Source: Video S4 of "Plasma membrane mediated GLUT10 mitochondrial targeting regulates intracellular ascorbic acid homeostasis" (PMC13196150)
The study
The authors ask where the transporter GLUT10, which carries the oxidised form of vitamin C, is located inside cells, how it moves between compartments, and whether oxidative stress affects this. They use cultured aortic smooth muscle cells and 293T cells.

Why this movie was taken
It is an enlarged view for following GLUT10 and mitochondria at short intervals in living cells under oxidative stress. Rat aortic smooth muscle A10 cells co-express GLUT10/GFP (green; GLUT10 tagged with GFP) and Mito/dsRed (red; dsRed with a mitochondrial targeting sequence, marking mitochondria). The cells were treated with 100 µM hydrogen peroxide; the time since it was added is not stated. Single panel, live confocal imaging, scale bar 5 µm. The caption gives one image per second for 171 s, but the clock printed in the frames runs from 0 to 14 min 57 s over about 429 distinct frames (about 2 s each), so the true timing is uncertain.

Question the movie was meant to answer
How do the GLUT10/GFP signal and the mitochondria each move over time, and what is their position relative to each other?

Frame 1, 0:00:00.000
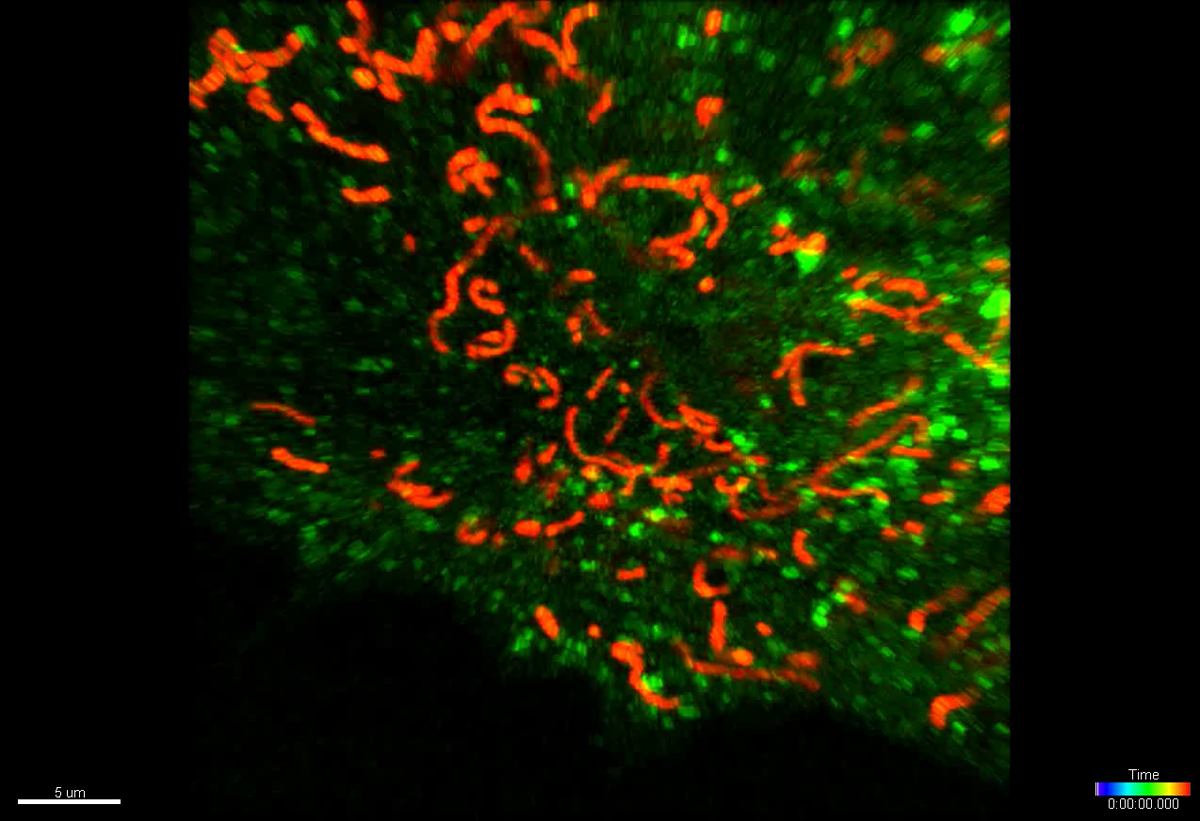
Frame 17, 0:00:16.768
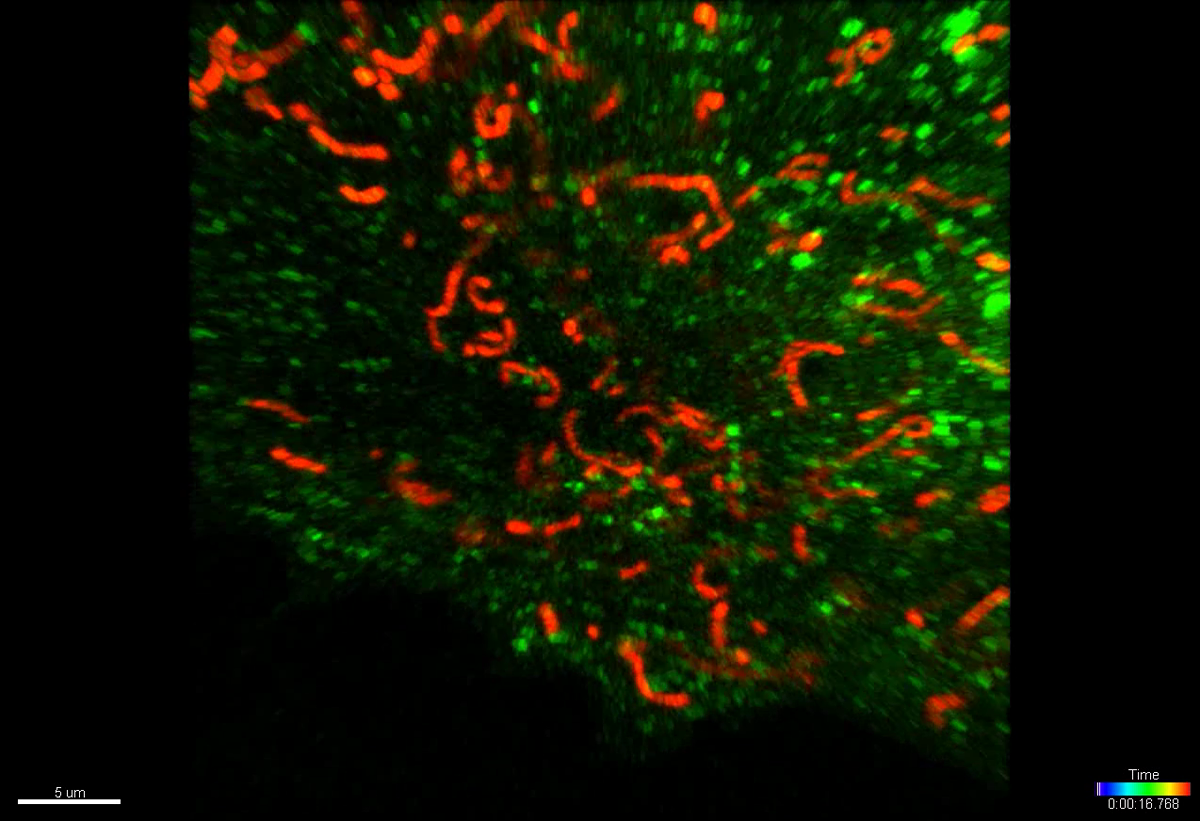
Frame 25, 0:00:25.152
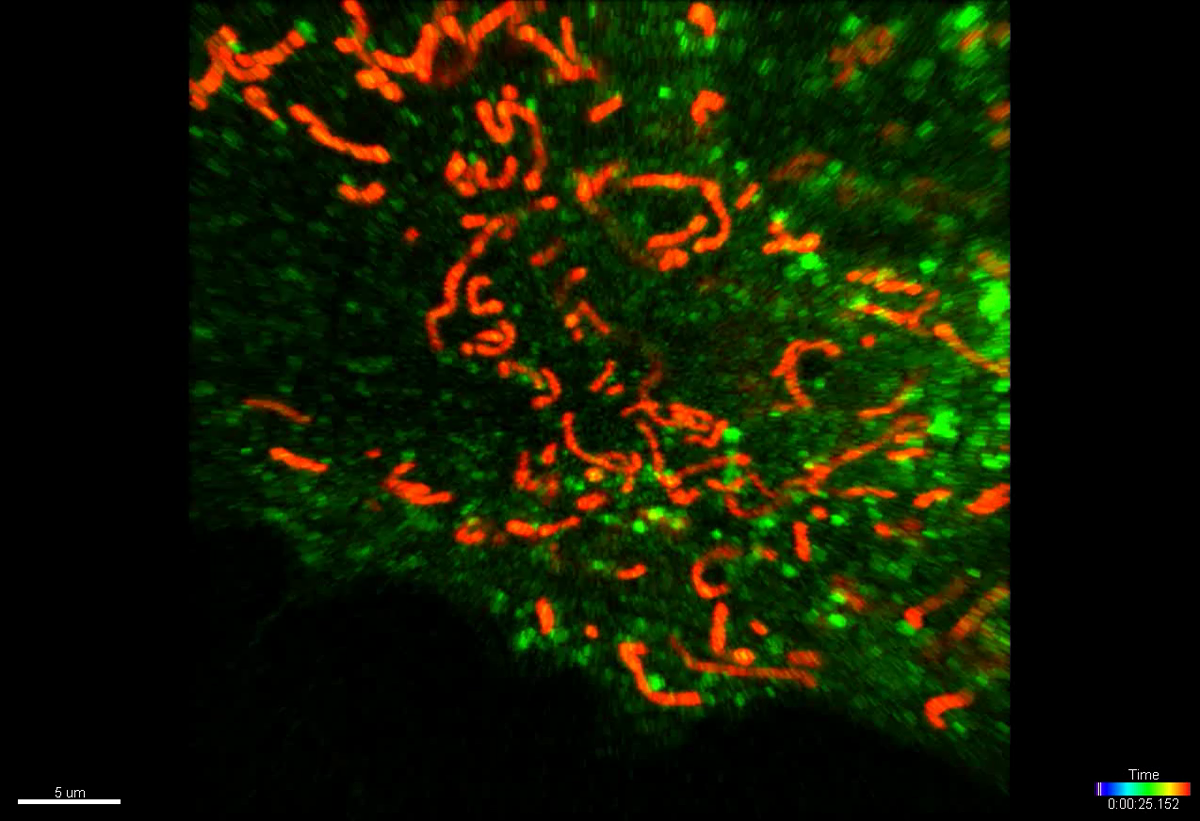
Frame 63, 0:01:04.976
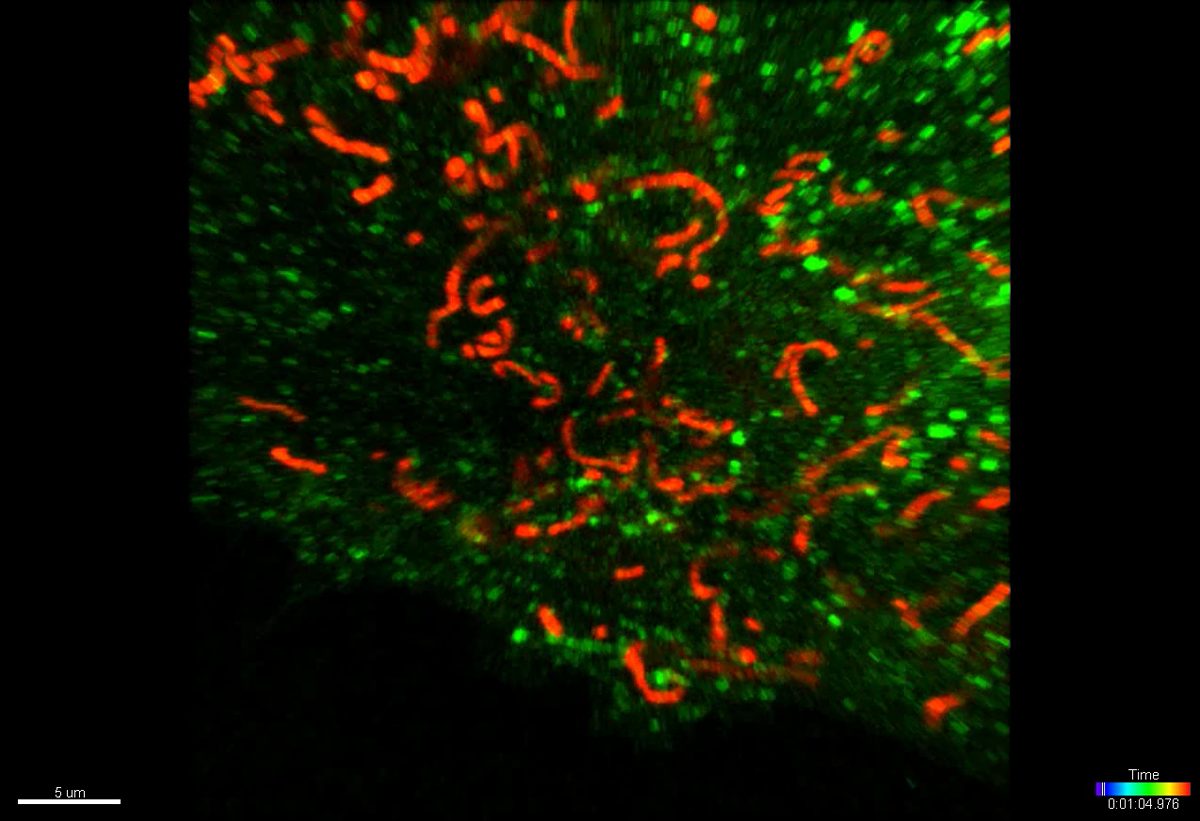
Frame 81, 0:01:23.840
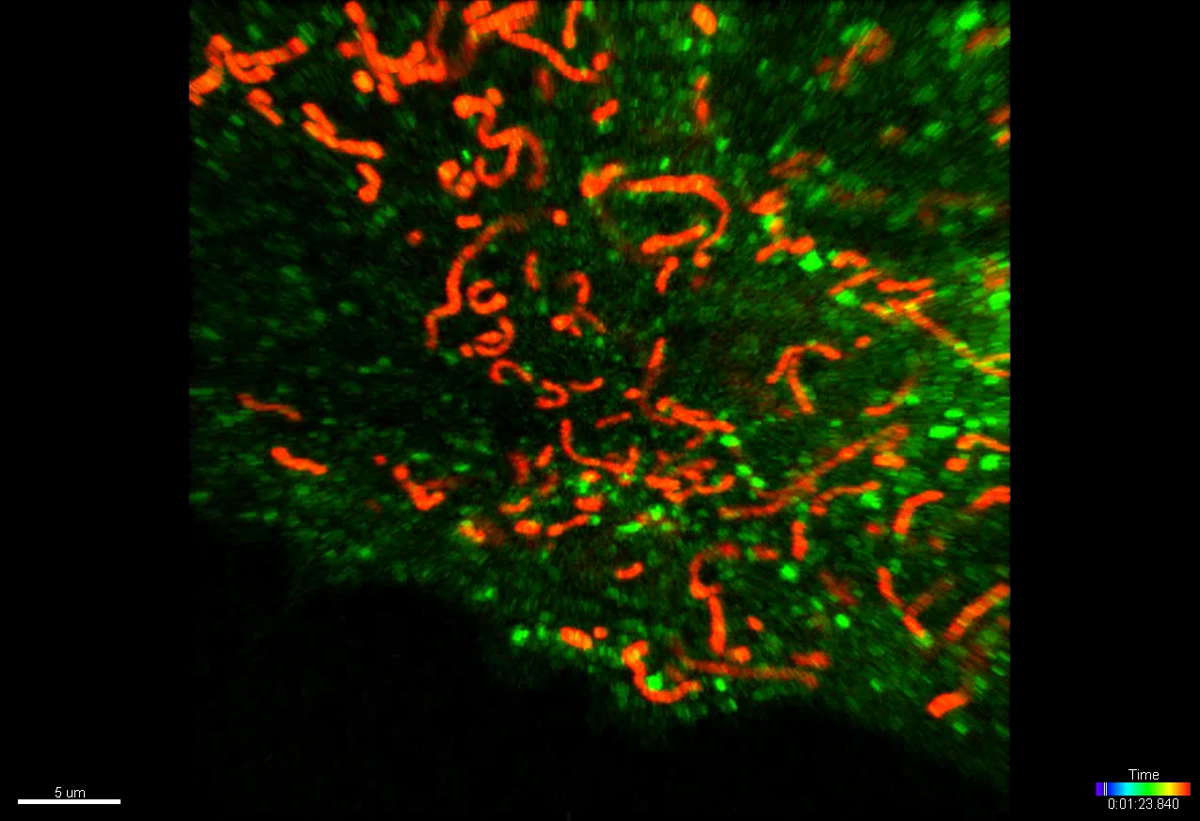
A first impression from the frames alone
Large GLUT10 body slides along, leaves and re-meets the same mitochondrial cluster. Seen: the body touches the cluster from the start, shifts along it by about a micron, separates from about 8:42, moves outward, is overlapped again by a mitochondrial arm from about 12:05, and lies apart again by about 14:00. Contact lasting minutes by the printed clock, with release and renewed contact, fits a reversible tether or shared confinement. Association across the whole field was close to chance, so this is a single-pair observation.

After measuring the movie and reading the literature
Vesicle stays beside mitochondria, separates, meets again
In one peroxide-treated muscle cell, one large GLUT10 body stayed against moving mitochondria at the edge of the nucleus for about 8.6 minutes, lay apart for about 3.4 minutes and was met again for about 1.8 minutes by a mitochondrial arm, which shows a contact that can break but not whether anything ties the two together.

The event is real, but it is one body in one cell. What would decide between a tether and confinement (depth, contact reporters, a fast untreated control) is not in these files, and the test that could be run, confined diffusion, partly counts against a tether.

A bright GLUT10 body about 1 um wide touches a mitochondrial rod from the first frame. It is in resolution-limited contact in 98% of samples for 8.7 minutes by the printed clock, lies apart by a median 0.62 um until 12.1 minutes, is met again until about 13.9 minutes, and then lies apart. The gap is visible in sharp frames. During the first contact the body shifts about 1.2 um sideways and back.

Two details of the first account change. Renewed contact is made by the mitochondrion, whose tip advances about 3 um in roughly 6 seconds past a nearly still body. And the same partner is not established: the rod stays to the left, and the new arm comes from a fragment first seen near frame 590.

Is it held there? Duration says little. Loose contact this long arises in 23% of confined random walks at the same spot, 20% of placements along the nuclear rim and 16-28% of shifted tracks. The body does follow the nuclear rim, as do nearby mitochondria. What chance reproduces poorly is staying beside rather than over the mitochondrion: as long a strict run appears in 0.6% of shifted tracks, 0.9% of rim placements and none of 2000 walks. Local motion across the contact is shared, unlike at 101 other patches. But a static point gives the strict run in 7%, the walks ignore volume exclusion, and the pair was chosen for being striking. Crowding remains sufficient; the mechanism is untested.

Other large bodies in this cell flank mitochondria about 8-10 points more than shifted controls, but only 9-18 of about 100 tracks here, and 35 of 302 outside the field, exceed control individually. The whole-cell movie is the same recording, so no independent repeat exists.

The source paper shows contact and merging over 4 to 40 seconds and models endosomal delivery. I found no release or renewed contact in what I read. This body stays separate, so not every contact ends in merging. The nearest paper, on HeLa endosomes, already reports transient contacts of 3-5 minutes and more contacts under oxidative stress; only the cargo, the cell type and one followed re-meeting are left as new.

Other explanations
Shared perinuclear confinement or track without binding (~55%, overlaps the best explanation). For: body follows the lower nuclear rim with mitochondria; loose duration reproduced in 23% of confined walks. Against: strict flanking is not reproduced by walks or rim placements, though these nulls lack volume exclusion.
Two organelles at different depths (~15%). For: no z; the second contact overlaps more (median 25%). Against: flanking and co-motion during the first contact.
Release seen only because of focus or dimming (~5%). Against: gap in sharp frames with a bright body.
Tracking swap between bodies (~5%). The body changes shape at frames ~289-325 and 585-620, without a position jump.
Fusion or delivery of this body into the mitochondrion (<5%): bright and separate at the end. Transfer of some GLUT10 during contact is untested.

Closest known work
Nearest: PMC5847334 (opened, Hsu 2018): transferrin endosomes in HeLa stay in close contact with mitochondria for 3-5 min, transiently, and oxidative stress increases endosome-mitochondria contacts. Same: minutes-long, reversible endosome contact. Left as new: GLUT10 cargo, smooth muscle cell, one followed body meeting mitochondria twice (n = 1).
PMC7985376 (opened): mitochondria-lysosome contacts form, stay tethered ~88 s on average and untether, imaged every 2 s, durations capped at 300 s. Same hold-and-release behaviour; differs in organelle marker and cell type.
PMC9437119, PMC8076251, PMC5670236 (titles/abstracts only): related contact and untethering work.
PMC13196150 (source, opened): GLUT10 vesicle contact and merging, no release.

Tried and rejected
Contact duration as evidence of binding: rejected, reproduced by confined walks (23%), shifted tracks (16-28%) and rim placements (20%). Tangential co-motion as sign of a fixed tether: absent. Common stage or field motion: rejected. In the apart period x co-motion at lag 20 was 0.59, so correlation with nearby mitochondria is not unique to contact. Association at chance (first reader): not upheld for large bodies, but the effect is small: flanking 38.5% v 28.1% (n=99 tracks, CI of difference 3-18 points), 35.7% v 27.9% with no bleed-through correction (n=106, CI 1-14); elsewhere in the same cell 39.2% v 30.2% (n=302, CI 6-12). Individually above control at P<0.05: only 18 of 99, 9 of 106 and 35 of 302. Runs of at least 8 min: 3 of 99 and 2 of 302; median run 1.3-1.4 min. Overall nearness was barely raised, 52.0% v 47.2% (n=105). The deficit of centres inside mitochondria reverses without correction (22% v 19%) and is not used. mmc5 as replicate: rejected, same recording. One run failed on memory.

